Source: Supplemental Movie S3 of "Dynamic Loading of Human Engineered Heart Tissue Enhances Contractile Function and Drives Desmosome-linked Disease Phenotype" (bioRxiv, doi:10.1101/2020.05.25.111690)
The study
The authors cast human stem cell-derived cardiomyocytes (90%) and primary human cardiac fibroblasts (10%) in a collagen/Matrigel gel around elastic PDMS strips. They test how mechanical load affects the tissues, made from control cells or from cells of a cardiomyopathy patient with desmoplakin mutations (DSPmut).

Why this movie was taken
It compares beating in four conditions, labelled left to right: 1x constrained, 1x dynamic, 8x constrained, 8x dynamic. 1x is a ~130 µm thick strip and 8x a ~260 µm strip, about eight times stiffer in bending. Constrained tissues stayed held in a well until day 28; dynamic tissues were freed at day 14 to beat against the strip. For contractility assays, day-28 tissues are out of the well in warm Tyrode's solution, one strip end fixed in a PDMS block. The thin arc is the strip; the thicker band joining its sides is the tissue. Greyscale stereomicroscope view, no fluorescent marker. A title card comes first. Scale bars probably 2.5 mm, as in the matching figures; no clock is visible. The labels do not say whether the cells are control or DSPmut.

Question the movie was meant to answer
Do tissue length, strip shape and movement during beating differ between the four loading conditions, and how?

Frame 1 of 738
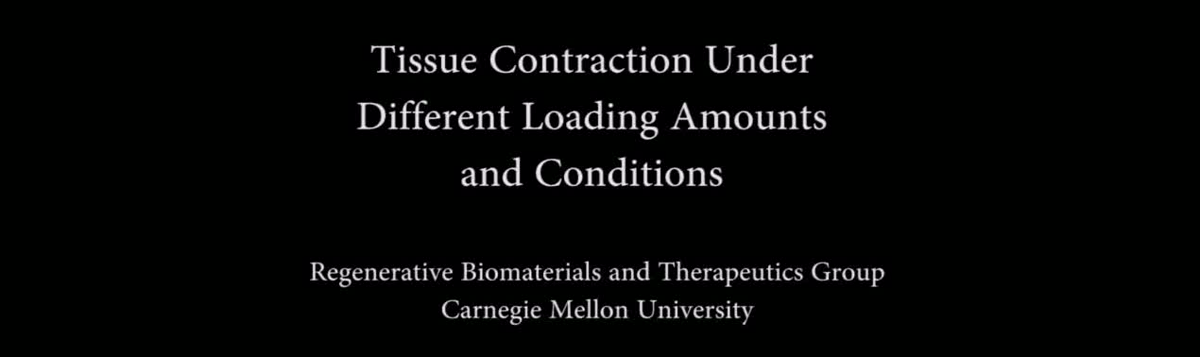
The system is a miniature strip of human heart muscle: stem cell-derived cardiomyocytes, with one cardiac fibroblast for every nine of them, in a collagen/Matrigel gel around an elastic PDMS strip. In tissues of this kind, fibroblasts pull on and compact the matrix while cardiomyocytes align and couple through gap junctions and desmosomes, where desmoplakin ties the junction to the intermediate filaments. Each action potential raises cytosolic calcium, the sarcomeres shorten, and the joined cells pull the strip's ends together. The strip's elastic recoil then helps to re-lengthen the relaxing muscle, so it stretches the tissue at rest (preload) and resists it during the beat (afterload). Its resting bend reports sustained tension, from passive matrix and cell tension plus any residual cardiomyocyte tone; the extra bend per beat reports active twitch force. An eightfold stiffer strip should bend less for the same force, so movement alone will not rank strength. The comparison asks how strip stiffness, and two weeks of freedom to shorten against it, remodel the muscle by day 28.

No tissue is visible yet: the frame holds only a title card announcing contraction under different loads, so resting length and beating cannot yet be judged.

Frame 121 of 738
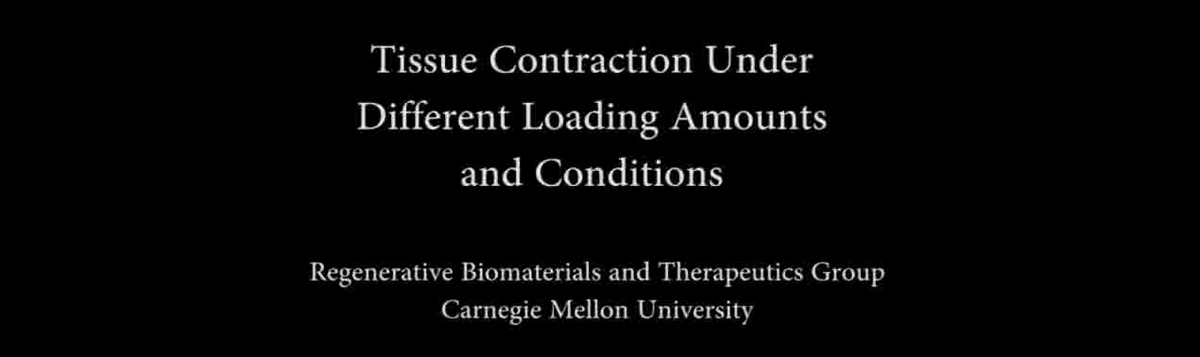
The heart tissues have still not come into view: the title card holds unchanged through this interval, so it carries no evidence about resting length, strip bend or beating in any of the four conditions. This stretch is not a pause between beats and says nothing about the tissues' rhythm.

When the tissues appear, two readings should be kept apart. How far each strip is bent between beats will reflect the tension and length the tissue has settled at by day 28, while the added bend during a beat will reflect cardiomyocyte shortening against that strip. Comparing constrained with dynamic tissue on the same strip thickness is the cleaner test of remodelling, because strip stiffness is then nominally matched; comparing 1x with 8x mixes the tissue's own force with the strip's resistance.

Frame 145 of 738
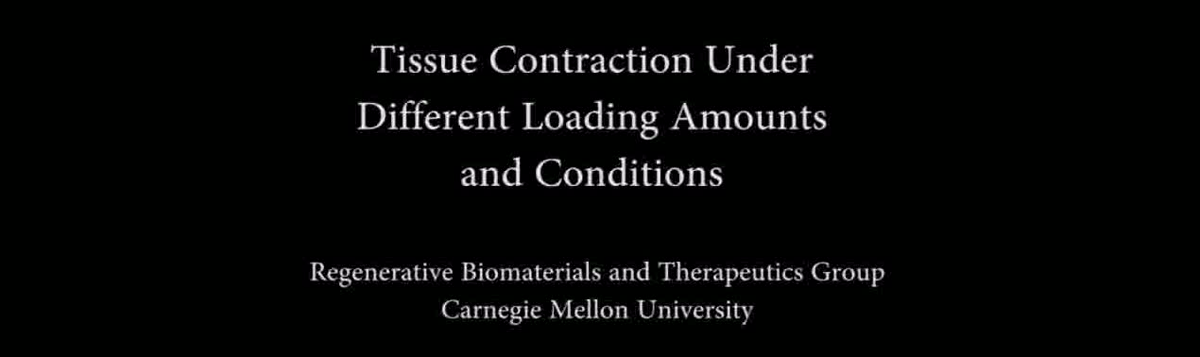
The heart tissues are still out of view behind the unchanged title card, so nothing about resting length, strip bend or beating in the four conditions can be read from this interval, and none of the earlier expectations is supported or weakened.

One caution applies once the tissues appear. All four should be out of their wells, so a constrained tissue will be bending its strip freely even though it was held until day 28. Any difference from its dynamic partner would therefore reflect what the cells and matrix became during culture, probably through differences in cell alignment, junctions and matrix compaction, rather than a restraint still acting during the recording.

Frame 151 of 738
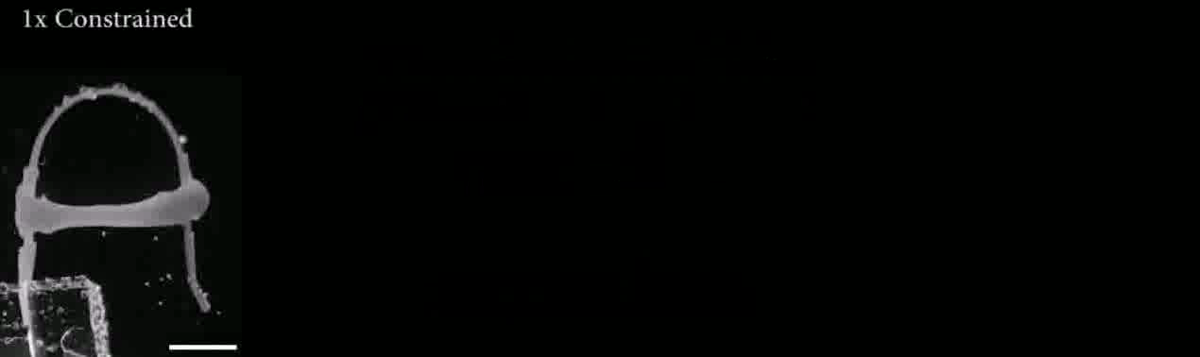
The first heart tissue, 1x constrained, is carrying enough tension to hold its thin strip in a deep arch now that no well restrains it, provided the PDMS relaxes toward straight when unloaded. The muscle spans the two limbs as one continuous band about 5-6 mm long, if the bar is 2.5 mm. It is slimmest in the middle and flares into bulky collars gripping the strip. That waisted shape fits fibroblasts and cardiomyocytes compacting the gel between two anchors, which in similar tissues aligns cells along the line of tension; alignment itself cannot be resolved here.

One limb is fixed in the PDMS block, so shortening should swing the free limb toward it. This single view cannot show whether the tissue is relaxed or mid-beat, so the bend may include some active twitch force. The other three conditions have not appeared, so there is no comparison yet.

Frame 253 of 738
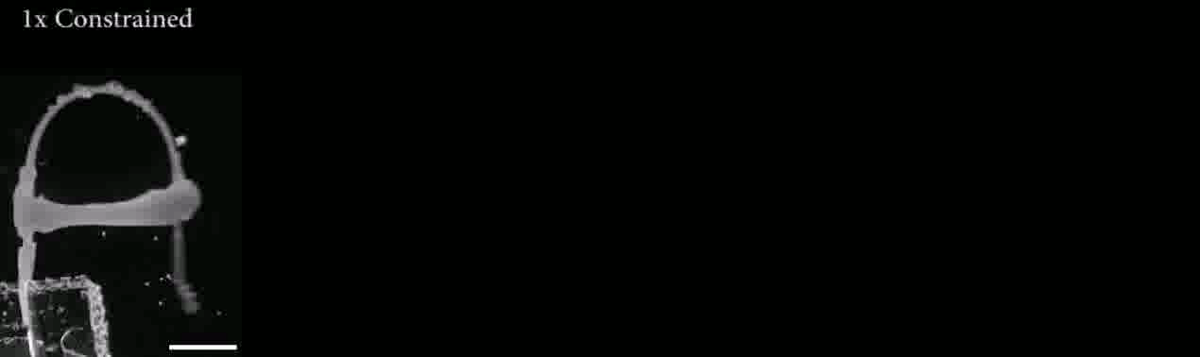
The 1x constrained muscle is beating. Its cardiomyocytes shorten together, bend the thin strip further and then let it spring back. It completes two beats about 40 frames apart and has started a third. At the deepest bend, the free collar is drawn roughly 0.5 mm toward the fixed one, about 8-10% of the band's length. The arch narrows, and the limb beyond the collar swings inward. The band also looks slightly thicker, as expected of shortening tissue that keeps its volume. It then returns to essentially its starting length, so the arch at first sight was probably close to the relaxed state.

That repeatable return suggests that sustained tension sets the resting bend and each twitch adds a smaller one. Movement of the whole band points to electrically coupled cells, with strip recoil probably helping re-lengthening as calcium falls. Now the tissue is partway through its third shortening, about 38 frames after the second, and its free limb is smeared by fast motion. Two intervals are too few to judge regularity, and no other condition is visible yet.

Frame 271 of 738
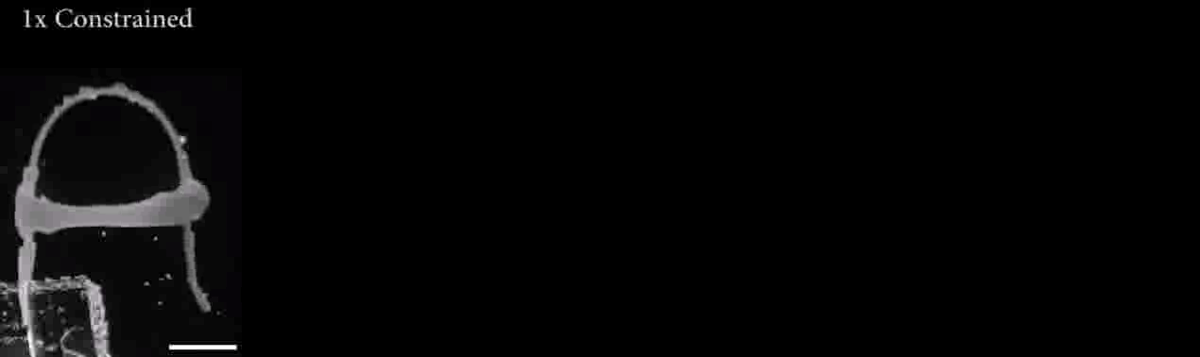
The 1x constrained muscle completes its third twitch and settles back to rest. The free collar moves further in and reaches its greatest shortening within a few frames, again about 0.5 mm. It then re-lengthens over roughly two to three times as many frames, and the band thins again. That asymmetry fits calcium release switching sarcomeres on quickly, then slower calcium reuptake and cross-bridge detachment, with strip recoil helping to pull the tissue long.

Because one limb is fixed, the pull also rotates the free side. Its collar dips by about 0.6 mm, lowest a few frames after it is furthest in, and rises slightly above rest as the muscle lets go before settling. The unattached limb beyond it swings in and recovers a little late, probably from fluid drag and bending, so collar separation is the better readout of muscle length. The resting span is recovered, with no visible residual shortening.

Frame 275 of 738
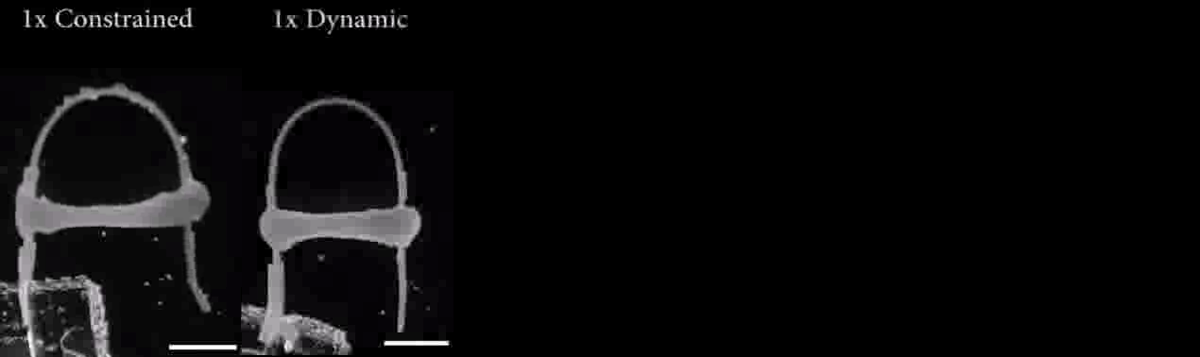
The 1x dynamic heart tissue now appears. It holds the same nominal thin strip more tightly bent than its constrained partner, so on first view the muscle free to shorten for two weeks is the shorter one. Its limbs stand about 5 mm apart where the tissue grips them, against nearly 6 mm in the constrained tissue at rest, using each panel's own bar. The arch is narrower and its limbs run almost parallel.

If this is its resting state, the dynamic tissue sustains more tension. Probably its fibroblasts kept compacting the gel and its cardiomyocytes settled at a shorter length once the well stopped holding the ends apart. Like its partner, it is a waisted band with bulky collars.

The dynamic tissue could instead be mid-twitch, but it would need shortening well beyond its partner's 0.5 mm to explain the whole gap. Its beating is not yet seen, and the constrained tissue shows no new twitch.

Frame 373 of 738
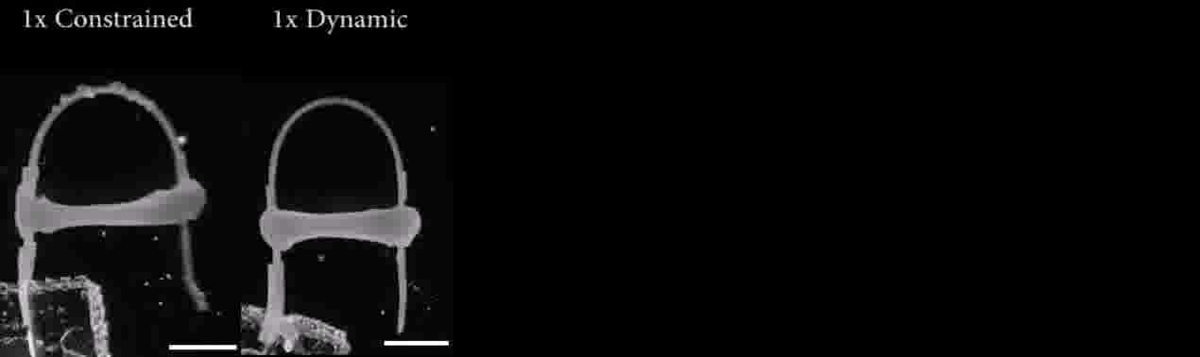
The 1x dynamic muscle beats twice, about 48 frames apart, and returns each time to the same span of roughly 5 mm, so its short length is its resting state, not a caught twitch. That strengthens the reading that freedom to shorten during culture left it with more sustained tension on the same nominal strip, probably through matrix compaction and cell remodelling. Each beat is small: the free collar draws in by about 0.2 mm, or 4%, within about six frames, stays in for several frames and then lets go. Such a still, short plateau suggests cells that stay activated but can pull the bent strip little further.

The constrained tissue twitches twice more, its free collar pulled in and then down by about 0.5 mm, and is just starting another beat. These beats match the earlier ones in timing and form so closely that its recording is probably replaying, so they add no new evidence of consistency. The smaller dynamic excursion does not by itself mean weaker cells, since that muscle starts shorter against a more bent strip.

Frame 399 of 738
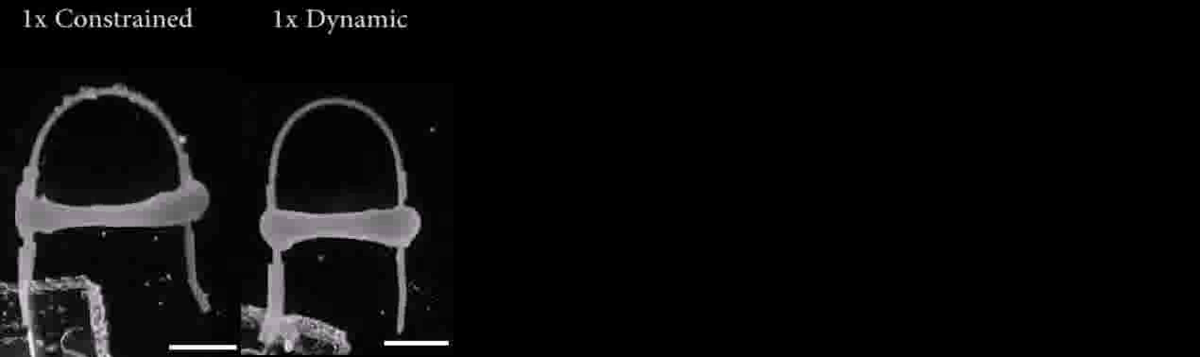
The 1x dynamic muscle beats a third time, about 49 frames after the second. Its free collar and lower limb draw in together by about 0.2 mm, stay in over several successive views, then return to the same short resting span. That is roughly 4% shortening, and it again supports the roughly 5 mm span as the relaxed length.

The 1x constrained muscle, which had just begun shortening, reaches about 0.5 mm within a few frames, relaxes and is now back at rest. It stays beyond half of its peak for only about 7 frames, whereas the dynamic muscle holds its smaller shortening for 11-12. If playback speeds match, the dynamic twitch is the longer one, perhaps through slower calcium removal or cross-bridge detachment. The two are probably separate recordings, so their offset says nothing about relative rhythm.

On nominally matched strips, the smaller dynamic excursion suggests less added force per twitch, although its total tension at peak may still be higher because it starts from a tighter bend. Shorter sarcomeres, stiffer compacted matrix or fewer active cells could each limit it; the movie cannot separate these.

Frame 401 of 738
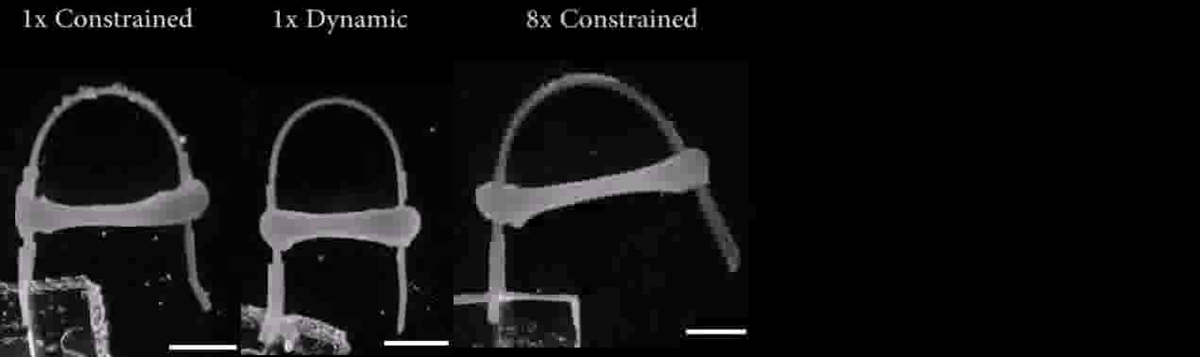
The 8x constrained heart tissue now appears. Its muscle is the longest so far, with about 8 mm between the limbs by its own bar, against roughly 6 mm for 1x constrained and 5 mm for 1x dynamic. A stiffer strip should resist being folded more, and this one is more open: its free limb splays outward where the thin strips' limbs run closer to parallel. The fixed limb stays upright, so the muscle slopes up to its free collar.

The longer muscle is not necessarily the weaker one. If both strips relax toward straight, bending one about eight times stiffer almost as far probably takes several times more sustained tension. That would also mean higher preload, holding the sarcomeres and matrix more stretched.

A single view cannot show whether it is resting or mid-twitch, though the 2 mm gap far exceeds any beat seen so far. The two 1x tissues stay at their resting spans.

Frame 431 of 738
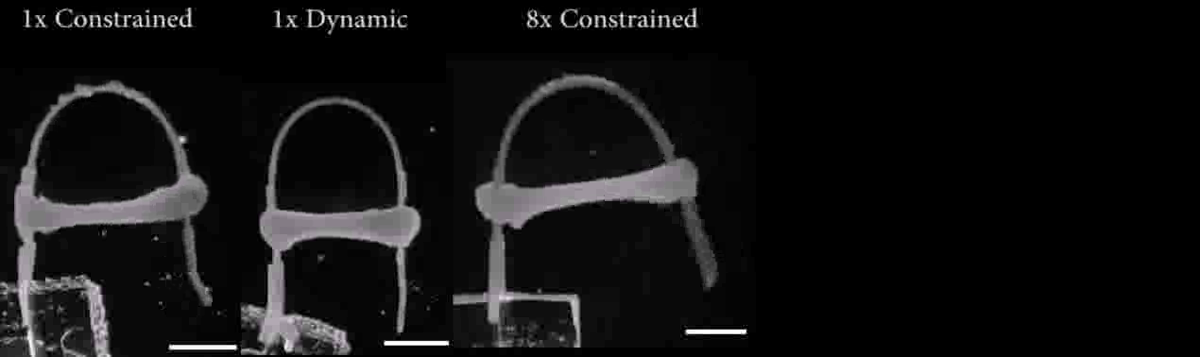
The 8x constrained muscle now beats against its stiffer strip. It held the same span for most of the interval, so the roughly 8 mm length is its resting state, as was uncertain before. Its free collar is now drawn in by about 0.5 mm and down, and the limb beyond swings in by about 1 mm, with roughly 5-6% shortening so far. Whether this is the peak is unclear.

That nearly matches the 1x constrained excursion on a strip nominally eight times stiffer, so the cardiomyocytes probably add several times more force per twitch. Greater preload could contribute, since stretched sarcomeres generally produce more force, but larger or better aligned muscle is equally possible.

The 1x constrained tissue completes another 0.5 mm beat, with its free collar recoiling slightly above rest. The 1x dynamic tissue draws in by about 0.2 mm and recovers, again shortening least of the three.

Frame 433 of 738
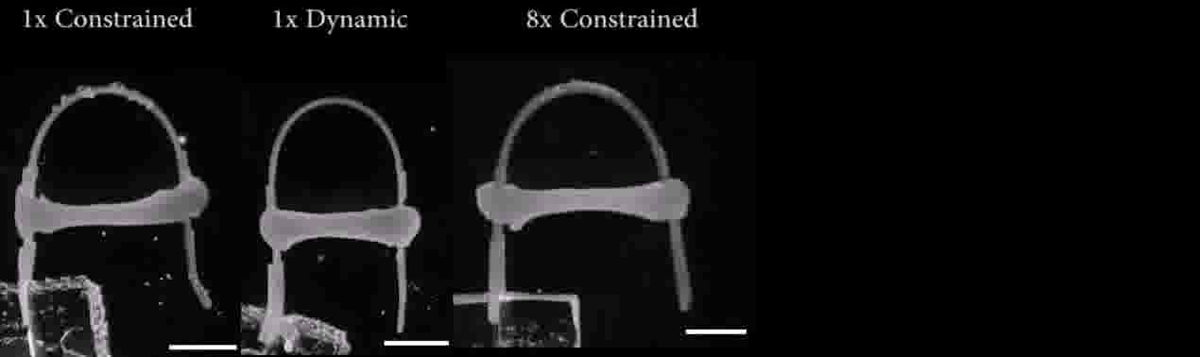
The 8x constrained muscle was still shortening when last seen, and within two frames its cardiomyocytes bend the stiff strip considerably further. Its free collar moves in by another 0.3-0.4 mm and drops by about 0.8 mm, bringing the sloping band nearly level. The free limb swings in by roughly another 1 mm and loses most of its splay. How much further it will go cannot be told from this view.

Total shortening is now about 1 mm, or 12%. It has passed the 0.5 mm of 1x constrained, in a longer muscle, so its fractional shortening is at least as large. If the strip is really eightfold stiffer, the twitch force added must be several times larger. Greater preload remains a possible cause. Much of the collar's drop is rotation about the fixed limb, not shortening.

Both 1x tissues stay near rest.

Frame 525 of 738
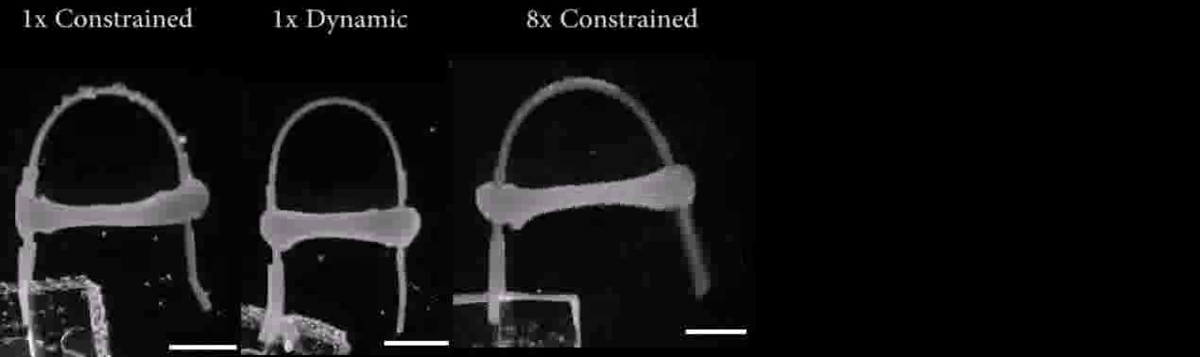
The 8x constrained muscle shortens a little further, to about 1.2 mm or 14%, holds its level band for several frames and relaxes fully. It then completes another such beat and starts a third, so its cardiomyocytes keep recruiting together against the stiffer strip. Each time, the free collar swings out and up, the band slopes again, and the roughly 8 mm resting span is restored, with no residual shortening. Calcium is probably cleared well before each new activation, while the strongly bent strip helps pull the tissue long.

It is now partway through that third shortening, its collar drawn in by about 0.4 mm with the free limb smeared. The onsets are 46-48 frames apart, a fairly regular rhythm.

The 1x constrained tissue makes two full 0.5 mm beats, and the 1x dynamic tissue draws in twice by about 0.2 mm and recovers, so the earlier ranking of movement holds. Both seem to be replayed recordings, so these beats repeat earlier ones. The 8x dynamic tissue is still absent.

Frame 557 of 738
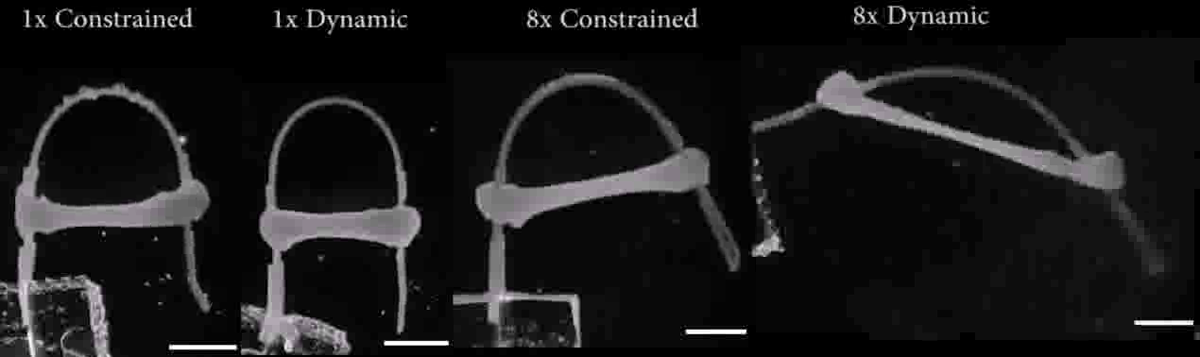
The 8x dynamic heart tissue appears and reverses the 1x trend: on the stiffer strip, the muscle freed for two weeks is the longer one. It spans about 11.4 mm by its own bar, against roughly 8 mm for 8x constrained, and its strip forms only a shallow arc. A twitch can only shorten it, so its resting length must be at least this long. Dynamic culture therefore does not simply shorten the muscle. The stiffer strip probably drew the compacted band out, perhaps through cell elongation, sliding or remodelling of junctions and matrix. Its slimmer waist fits this. The flatter strip implies less sustained tension than in its constrained partner. Genotype is not stated, but in the paper's companion movie a control 8x dynamic tissue bows its strip much like this one, whereas a DSPmut tissue lies almost straight along its strip, so this looks more like control. Its beating is not yet seen, though its smeared free limb suggests it is moving.

The 8x constrained muscle was still shortening when last seen: its band becomes level, then it re-lengthens within about 11 frames and rests. Both 1x tissues repeat their earlier beats.

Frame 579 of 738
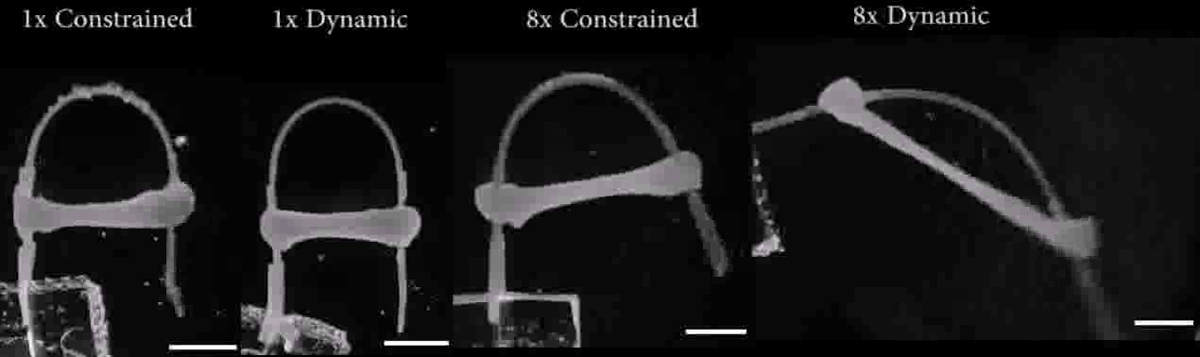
The 8x dynamic muscle beats with the largest movement of the four conditions. It shortens quickly, drawing its collars from about 11.4 mm apart at first sight to about 9.9 mm. That is 1.5 mm or 13%, and the full twitch is probably larger because it was already moving when it appeared. The shallow arc curls into a deep bend, and the free collar swings more than 5 mm, mostly by rotation about the fixed side. The muscle holds near peak for several frames, then lets go slowly at first and faster later. That fits sustained calcium and attached cross-bridges giving way to reuptake and strip recoil. Now its span has regained its first-seen length while the free side is still swinging back.

The deep twitch shows that the long resting band is well coupled, which makes gross mechanical failure of its junctions unlikely. Longer sarcomeres and better alignment probably contribute, but excursion on a bowed strip does not translate simply into force.

Both constrained tissues rest, then start shortening; 1x dynamic stays still.

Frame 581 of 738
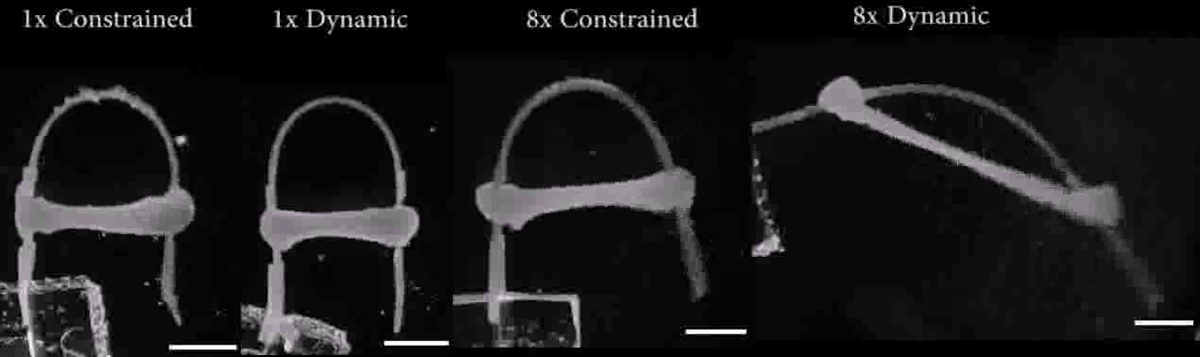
The 8x dynamic muscle is finishing its relaxation, and its strip is still unbending: the free collar swings up and outward by about 1.6 mm while the band lengthens by only about 0.2-0.3 mm, to roughly 11.6 mm. Most of that travel is rotation about the fixed side. Because this strip bows shallowly, small changes in its end-to-end length go with large changes in its angle, so the last few cross-bridges letting go could release a big swing. Lagging recoil or fluid drag would look similar. Either way, the sweep overstates how much the sarcomeres are changing length.

The 8x constrained muscle is in the opposite phase. Its cardiomyocytes pull the free collar in by about 0.3 mm and down by 0.6 mm, bringing the band closer to level, much like its earlier deep twitch. The 1x constrained collar drops by about 0.2 mm with little further inward movement, so that muscle is near its peak. The 1x dynamic collar shifts in by about 0.1 mm, which probably marks the onset of a beat.

